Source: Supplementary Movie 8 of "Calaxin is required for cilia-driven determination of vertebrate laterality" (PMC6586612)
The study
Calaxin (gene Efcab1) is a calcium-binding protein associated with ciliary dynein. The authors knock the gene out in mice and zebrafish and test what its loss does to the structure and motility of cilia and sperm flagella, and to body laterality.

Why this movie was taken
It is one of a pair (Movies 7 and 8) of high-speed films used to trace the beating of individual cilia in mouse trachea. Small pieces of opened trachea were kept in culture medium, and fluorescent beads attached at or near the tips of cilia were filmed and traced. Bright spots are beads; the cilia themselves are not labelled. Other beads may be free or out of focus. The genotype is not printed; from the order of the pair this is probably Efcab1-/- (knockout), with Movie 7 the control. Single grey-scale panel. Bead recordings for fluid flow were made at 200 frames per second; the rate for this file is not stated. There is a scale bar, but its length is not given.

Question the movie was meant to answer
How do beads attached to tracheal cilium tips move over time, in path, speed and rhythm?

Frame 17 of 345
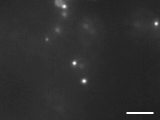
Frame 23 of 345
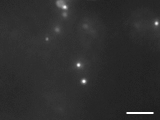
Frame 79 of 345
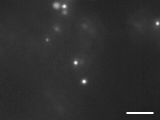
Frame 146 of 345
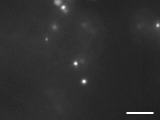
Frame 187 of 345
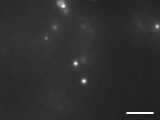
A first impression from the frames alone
A neighbouring bead migrates past the cilium's inner turning point during the slow, short-reach episode. The notes treat this dim bead as a fixed spot that gets uncovered. Across the sheets it moves: at frames 6-17 it lies almost on the return path and nearly merges with the upper bead at frame 23; by about frame 168 it lies roughly a quarter of a scale bar away, clear of the path and nearly perpendicular to the stroke, and then almost stops. Most of the shift falls between about frames 30 and 110, overlapping the slow cycles (about 52-134), and reach recovers once it is clear. Inference: a neighbouring cilium tip, mucus strand or shared tether may have loaded or obstructed this cilium for a few cycles, so the slowing need not be an axonemal switching fault. It may lie at another depth, and one coincidence does not prove contact.

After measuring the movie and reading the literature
Drifting neighbour bead does not explain slow cilium
In one film, a blurred bead beside one beating airway cilium really does drift sideways while that cilium makes two slow and several short strokes, but the cilium made a full stroke when the bead was nearest and short strokes again after it had moved away, so closeness alone does not explain the slowing.

The cause of the slow spell cannot be tested here: one film shows one cilium, one spell and one drifting neighbour, without depth. What can be tested is the simplest version of the proposal, that the dim bead slows and shortens the stroke by being close to it.

The drift is real. The dim bead moved about 6 px, roughly a quarter of the scale bar, across the stroke axis, mostly over frames 18-105. Simulated fixed beads give no such trend. The spell is also real but shorter than described: 2 of 14 cycles were long (28 and 29 frames, against 21-24), while reach was reduced in five cycles.

Closeness does not explain it. In the cycle when the dim bead was nearest, the stroke was normal (23 frames, 9.3 px), although the bead was hidden at the turn itself. In the last 3 of 3 cycles reach fell again, to 6.4 px, with the bead about 8 px away and no slowing. One short cycle was fast. The second long cycle began slowly at the far end of the stroke. Across 14 cycles distance predicted neither period (p=0.33) nor reach (p=0.27).

Three results go against dismissing the neighbour. Drift speed correlated with period (rho 0.58, p=0.03, uncorrected, from serially related cycles). The dim bead moved further in 100 frames (5.5 px) than six other tracked spots (0.8-4.0 px). And it oscillates with the stroke (r=0.63) in a way static simulations do not reproduce. So the two are coupled, by flow, tissue or contact, but coupling need not mean obstruction.

The spell has two other features. The tip loop clearly reversed direction in 2 of 14 cycles and weakly in a third. The lower bright bead kept closer to its usual rhythm while this cilium lagged by up to nine frames, but its small double-peaked motion leaves the phase count ambiguous. The one comparable film, the probable control, shows 27 of 27 steady intervals and no reversal.

The paper already reports slower tracheal beating and plots unequal knockout beats in Fig. 3e; Supplementary Fig. 3 shows slightly fewer outer dynein arms there. Load slowing bead-tipped tracheal cilia is known. I judge irregular beating of a probably mutant cilium, with a bystander bead, the likeliest reading at about 55%, loss of step with another neighbour about 20%, and load from the dim bead's structure about 15%. What remains new is small: a caution that bead-tip recordings should log neighbours.

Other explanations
1. The dim bead's cilium, or a strand, loads or contacts this cilium: about 15%. For: timing; real beat-rate coupling; drift speed v period. Against: normal stroke at closest approach (dim bead hidden at that turn), short reach in 3 of 3 last cycles with it clear, distance not significant over 14 cycles. It is out of focus (fit amplitude 16-17 early, 28 late, against about 197), so depth is unknown. Flow or shared tissue movement could give the coupling without load.

2. Loss of step with another neighbour (lower bright bead): about 20%. For: its main y peaks keep 24, 24, 27, 24-frame spacing while lag goes 0, -4, -9, -6, -3, 0, then 0 to +3. Against: small (about 1.5 px), double-peaked motion; Hilbert phase reaches about -0.4 cycle, then jumps to -1, so slip or recovery is ambiguous. One event, and it may be effect rather than cause.

3. Unseen mucus, tissue movement or other: about 10%; untestable here. Top blob has one 25-frame peak interval (74-99) but minima 18-23, so a wider disturbance is not excluded.

4. Tracking crosstalk makes the dim shift: under 2%. Whole-field drift: under 2%; lower bead moves at most 0.75 px per 100 frames.

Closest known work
Nearest: PMC6586612 (source, opened): slow and unequal -/- tracheal bead traces in Fig. 3e. New here: only the cycle-by-cycle numbers and the drifting dim bead.
PMC6197291 (opened): bead-tipped mouse tracheal cilia; viscosity lowers frequency 4.9 to 3.0 Hz and amplitude 3.6 to 2.9 um; trapping gives near-linear motion. Same: load slows and shortens strokes. Differs: isolated demembranated cilia, imposed load.
PMC3973360 (opened): phase slips in Chlamydomonas flagella with smaller beat. Differs: frequency rises there, falls here.
PMC10139691 (opened): calaxin loss gives partial outer-dynein loss and irregular cilia in zebrafish; no bead tracking.
PMC4113993 (search abstract only): flow coupling depends on spacing.

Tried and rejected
- Fixed dim bead merely uncovered: rejected.
- Halo crosstalk as source of the drift: rejected; as source of the beat-rate oscillation: not reproduced.
- Whole-field drift: rejected.
- My earlier point that other beads creep similarly: withdrawn; the dim bead moves most over 100 frames.
- Distance v period or reach: not significant over 13 or 14 cycles.
- Drift speed v period: rho 0.58, p=0.03, went against my reading; kept but uncorrected.
- Lower-bead phase slip as full explanation: ambiguous.
- Movies 4 and 10: unusable for this question.

